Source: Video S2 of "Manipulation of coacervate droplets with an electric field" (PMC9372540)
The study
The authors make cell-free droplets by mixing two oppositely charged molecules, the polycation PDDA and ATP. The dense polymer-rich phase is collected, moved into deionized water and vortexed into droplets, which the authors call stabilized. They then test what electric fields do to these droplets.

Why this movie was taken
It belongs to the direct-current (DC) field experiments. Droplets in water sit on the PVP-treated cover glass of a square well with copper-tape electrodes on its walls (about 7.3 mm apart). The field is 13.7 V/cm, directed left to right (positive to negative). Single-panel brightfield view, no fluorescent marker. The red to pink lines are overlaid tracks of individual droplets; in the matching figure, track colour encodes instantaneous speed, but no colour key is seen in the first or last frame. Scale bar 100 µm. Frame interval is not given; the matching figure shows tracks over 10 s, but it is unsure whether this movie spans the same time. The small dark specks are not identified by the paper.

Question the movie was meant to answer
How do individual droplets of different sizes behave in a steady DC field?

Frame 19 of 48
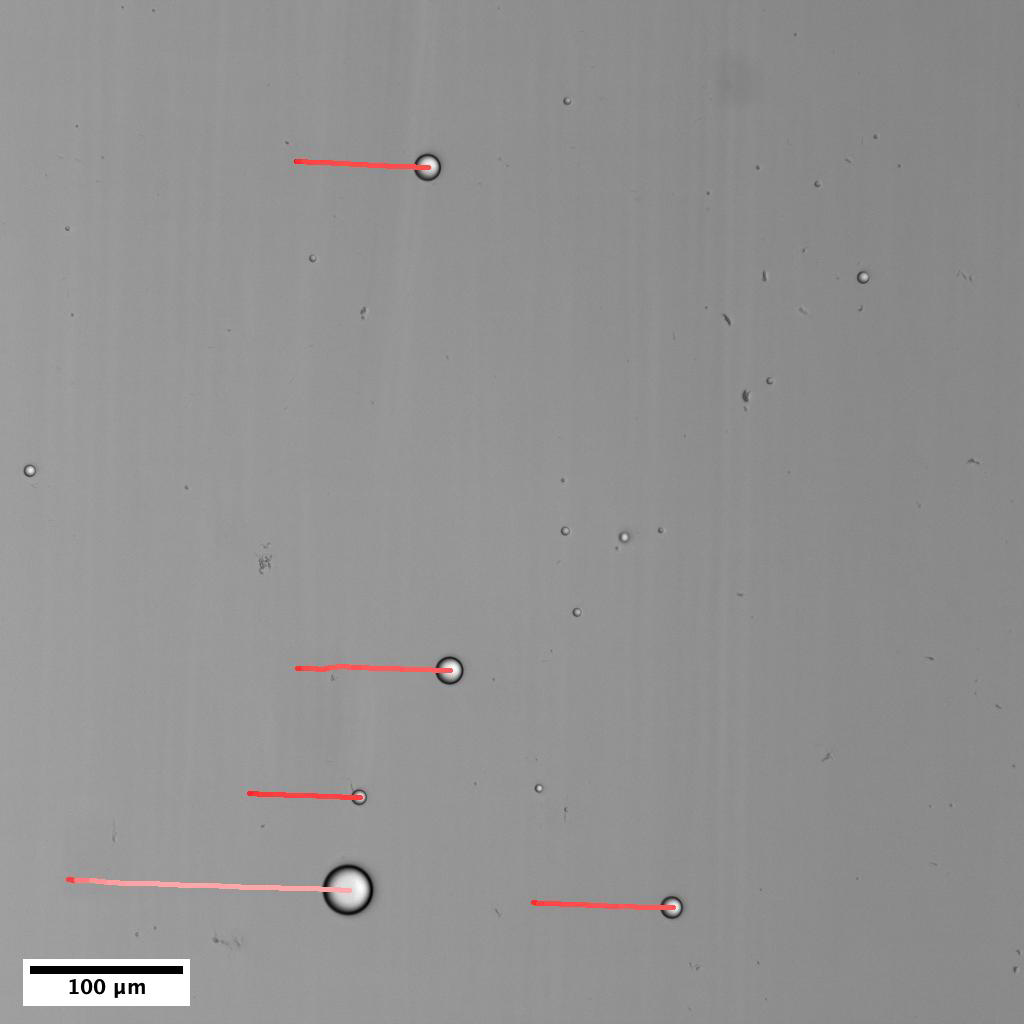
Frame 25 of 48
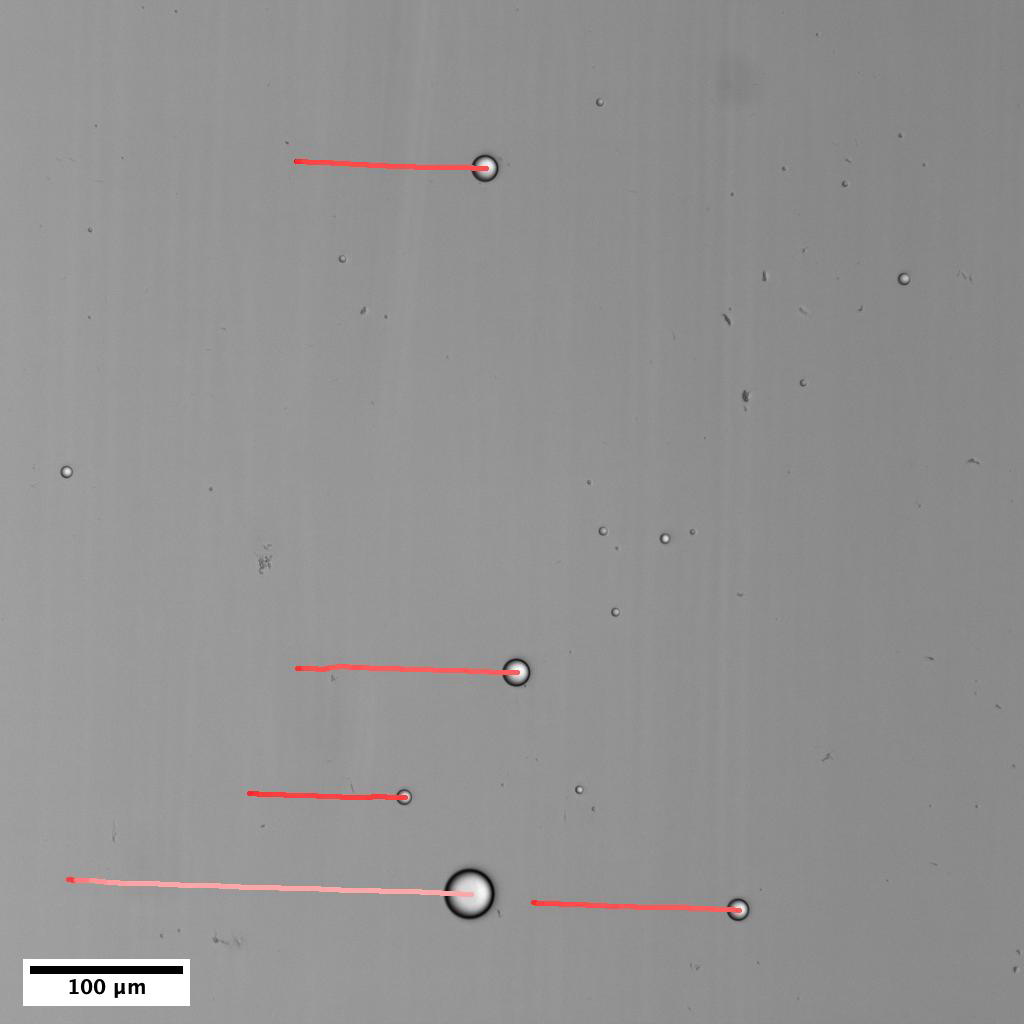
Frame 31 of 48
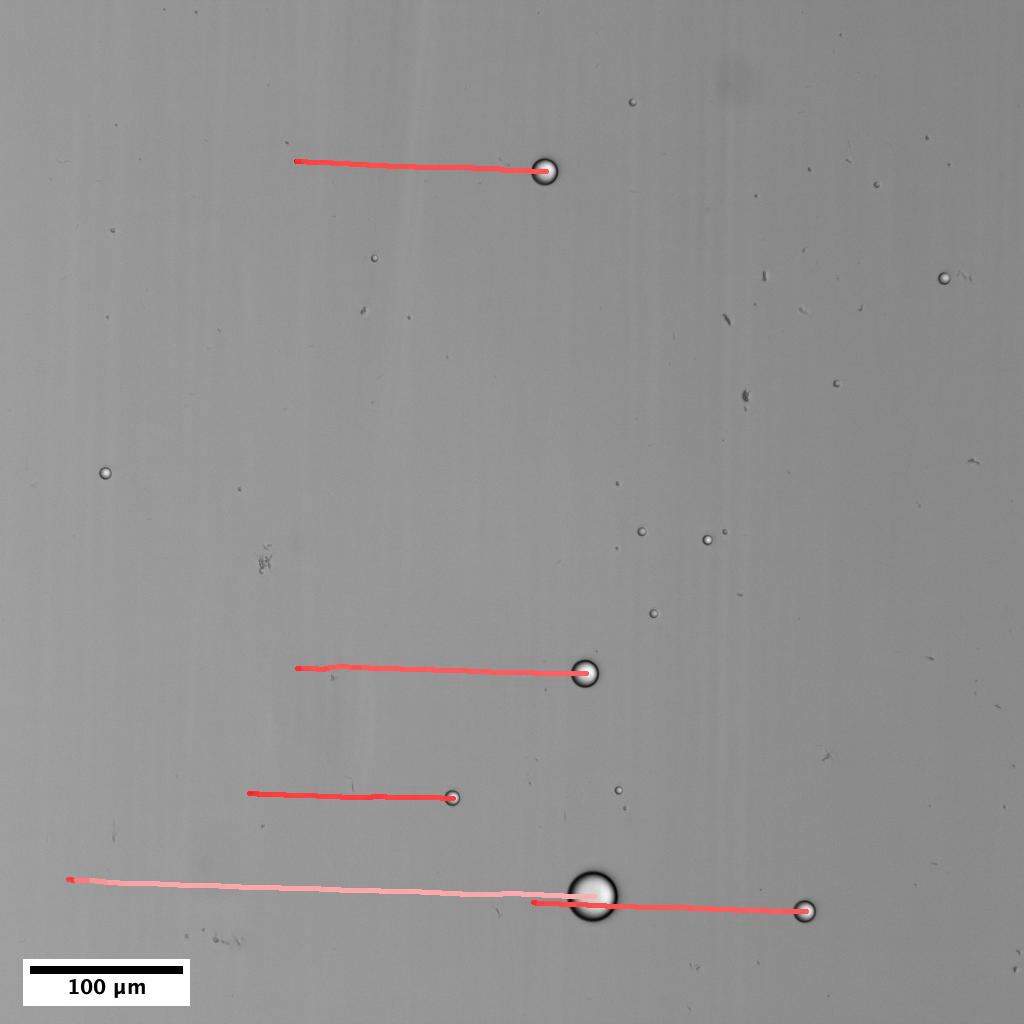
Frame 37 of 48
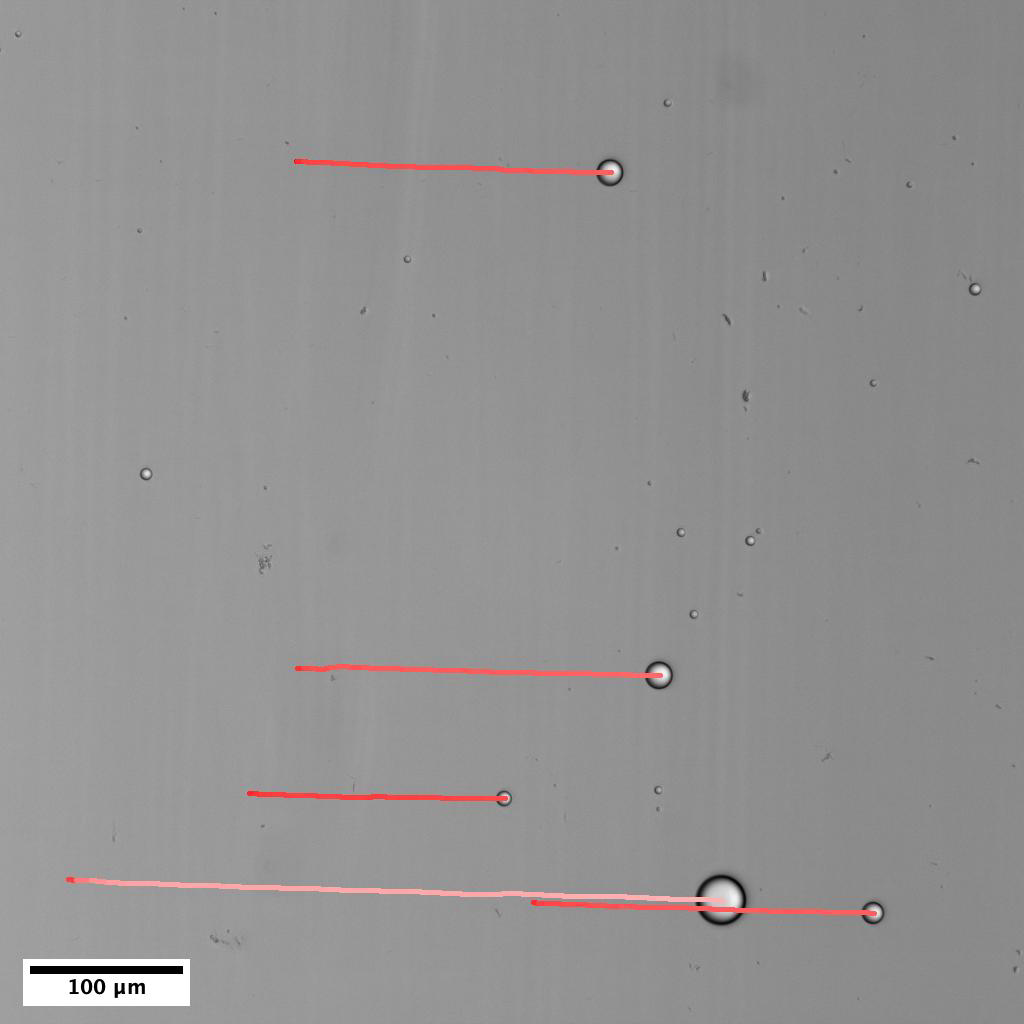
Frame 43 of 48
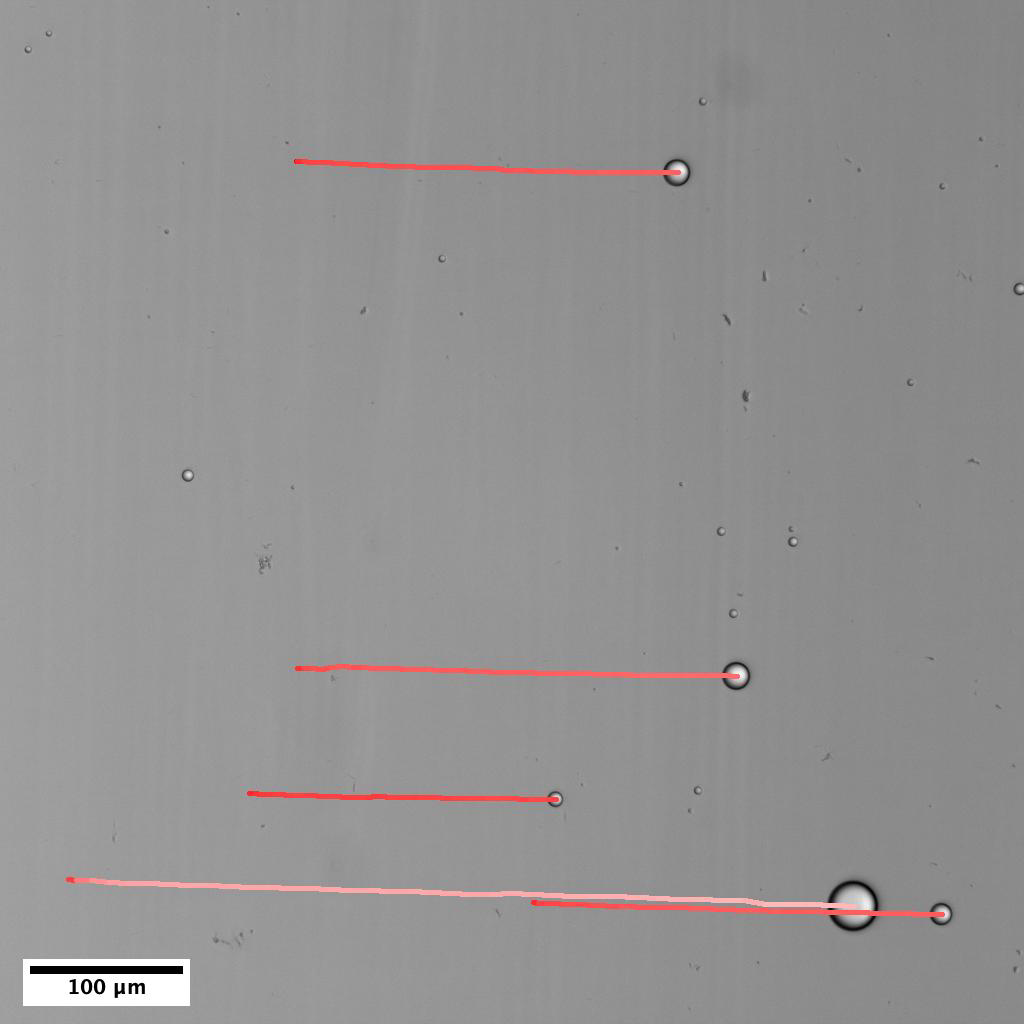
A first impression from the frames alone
The large droplet slows a neighbour beside it and speeds up one ahead: the sign pattern of displaced water. Seen: the 10 µm droplet slows by less than a tenth as the large one passes abeam at about 40 µm gap. The 15 µm droplet ahead quickens from about 7-8 to about 10 µm per frame as the gap falls to 2-3 µm. Established: a thin-layer electrophoretic droplet creates a dipole-like flow that is backward at its sides and forward ahead, fading with distance cubed. A droplet pulled by a net force would drag both neighbours forward. Inference: the two opposite signs together are stronger evidence for force-free electrophoresis than either event alone. The cubic law predicts only about 2% slowing abeam, so that signal is near tracking error. The front gain roughly fits, but field distortion in a narrow gap is also possible.

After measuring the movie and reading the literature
Big droplet nudges one ahead; sideways slowing unproven
In the single approach filmed, a smaller droplet sped up by about 40 percent as a larger, faster droplet closed to a few micrometres behind it in an electric field, but the claimed slowing of a droplet passed at the side cannot be told from ordinary speed wander.

In this movie a roughly 32 µm coacervate droplet, driven rightward by a steady field, overtakes smaller, slower ones. The first reader saw it slow a droplet at its side and speed up one ahead, and read the two signs as the signature of force-free electrophoresis. I re-tracked the droplets with the drawn lines masked out.

The side test comes out against the claim. The 10 µm droplet dips by about a tenth near frames 18-22, but after dividing out shared drift it falls just as low later, when the large droplet is far away. Droplets with no larger neighbour passing show dips about two thirds as deep. Slowing repeats in none of three other passages at 89-109 px, and two specks at 45-53 px were, if anything, fast during field onset. Speck heights are unknown, so they are imperfect tracers.

The push on the droplet ahead is real, in the one close approach filmed. Its speed holds at 7.4 µm per frame, then rises to 8.0, 8.8 and 10.6 in the last three intervals as the gap closes to a few micrometres. Positions read by eye agree, and none of the four other tracked droplets jumps then. Beyond about 70 px centre distance nothing stands clearly above noise. Before that, this droplet lagged slightly behind the general acceleration, which I cannot explain.

I computed the expected flows above a no-slip floor. The floor shrinks the abeam signal of both a force-free dipole and a pulled droplet to under 0.3 px per frame, so the side droplet decides nothing. Ahead, both push forward. A pulled droplet should already give 0.8-1.8 px at 72-105 px, which is not seen; a dipole has the right reach but under-predicts the last interval and fits imperfectly (rms about 0.36 against 0.57 for pulling, noise about 0.2). I prefer the dipole, with near-contact effects possible in the last steps. Cause is inferred: one event, assumed heights. Dielectric attraction has the wrong sign.

Fig. 3 and the text use this experiment to show that speed grows with size. The supplement models net force against Stokes drag and concedes that flows contribute; neighbour effects are not reported. A later study (PMC11053090) already attributes the size law to electrophoresis of liquid droplets.

So half the observation stands and the two-sign argument does not. What remains is probably an ordinary short-range hydrodynamic push, seen once. The three other movies opened cannot test it. It would need many approaches with tracers at known height.

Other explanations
1) Net-force (Stokes-drag) motion near the floor. Abeam its drag shrinks to +0.02 to +0.27 px over the heights tried, so the side droplet does not discriminate. Ahead it predicts 2.4, 3.2, 4.0 px, a better match to the last interval than the dipole, but also 0.8-1.8 px at 72-105 px where at most 0.36 is seen. Fit rms 0.56-0.58 against 0.35-0.40. Its forward sign also fits the two close side specks. Disfavoured, not excluded: about 15%. Unbounded Stokes drag (6-12 px) is excluded.
2) Local field or osmotic-flow distortion, or repulsion near contact: could add the steep last step; about 15% as main cause, untested.
3) Dielectric attraction along the field axis: would pull the front droplet backward; wrong sign for the gain, under 3%. It could contribute to the slight earlier lag (speculation).
4) Shared or place-dependent drift: real (mid 11 to 13.7, top 8.3 to 12, big 20 to 23 px/frame) but gradual; no droplet crosses the same right-edge place alone, so a local effect there is not fully tested. For the abeam dip, wander in drift, height or Brownian motion is preferred (about 75%).
5) Tracking artefact: unlikely for the front gain (overlay masked; eye positions agree), though in frame 48 the big droplet's ring enters the small one's fit window and could bias it by a fraction of a pixel.

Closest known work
PMC11053090 (opened, keyword passages) is nearest: microelectrophoresis of coacervates with the same linear speed-size law, citing the PDDA-ATP result, explained by Ohshima's theory of liquid droplets with thin double layers. Same: larger droplets outrun smaller ones in DC. Differs: no pair velocity effect in the passages read. Left as new: one droplet's late gain in front of a larger one. PMC9372540 (source, opened): same movie, size-dependent speed only. PMC4756681 (opened by keyword): coacervates in stronger fields, vacuoles and ejection; no pair hydrodynamics in passages read. PMC6187325 (abstract only): simulated particle pairs under DC with thin double layers; dielectrophoretic assembly of deformable particles. Theory of electrophoresis of unequal spheres is recalled as established; no primary paper was retrieved.

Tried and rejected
First trackers failed: bad start positions, overlay lines leaking into the background, templates drifting (small10 lost); a check tracks are used for the five droplets, a check for u3. A finer speck tracker returned nothing, replaced by centroiding. Windowed dips from local trend: small10 reaches -0.59 px, but top -0.41 and big -0.36 with no larger neighbour passing, so the dip is not outstanding. Abeam forward drag as a refutation of force-free motion: tested with wall-bounded flow and dropped, both predictions are too small at 93 px. Power-law fit dropped (three points). Speck-map test by angle dropped: heights unknown, single-interval noise about 0.5 px.

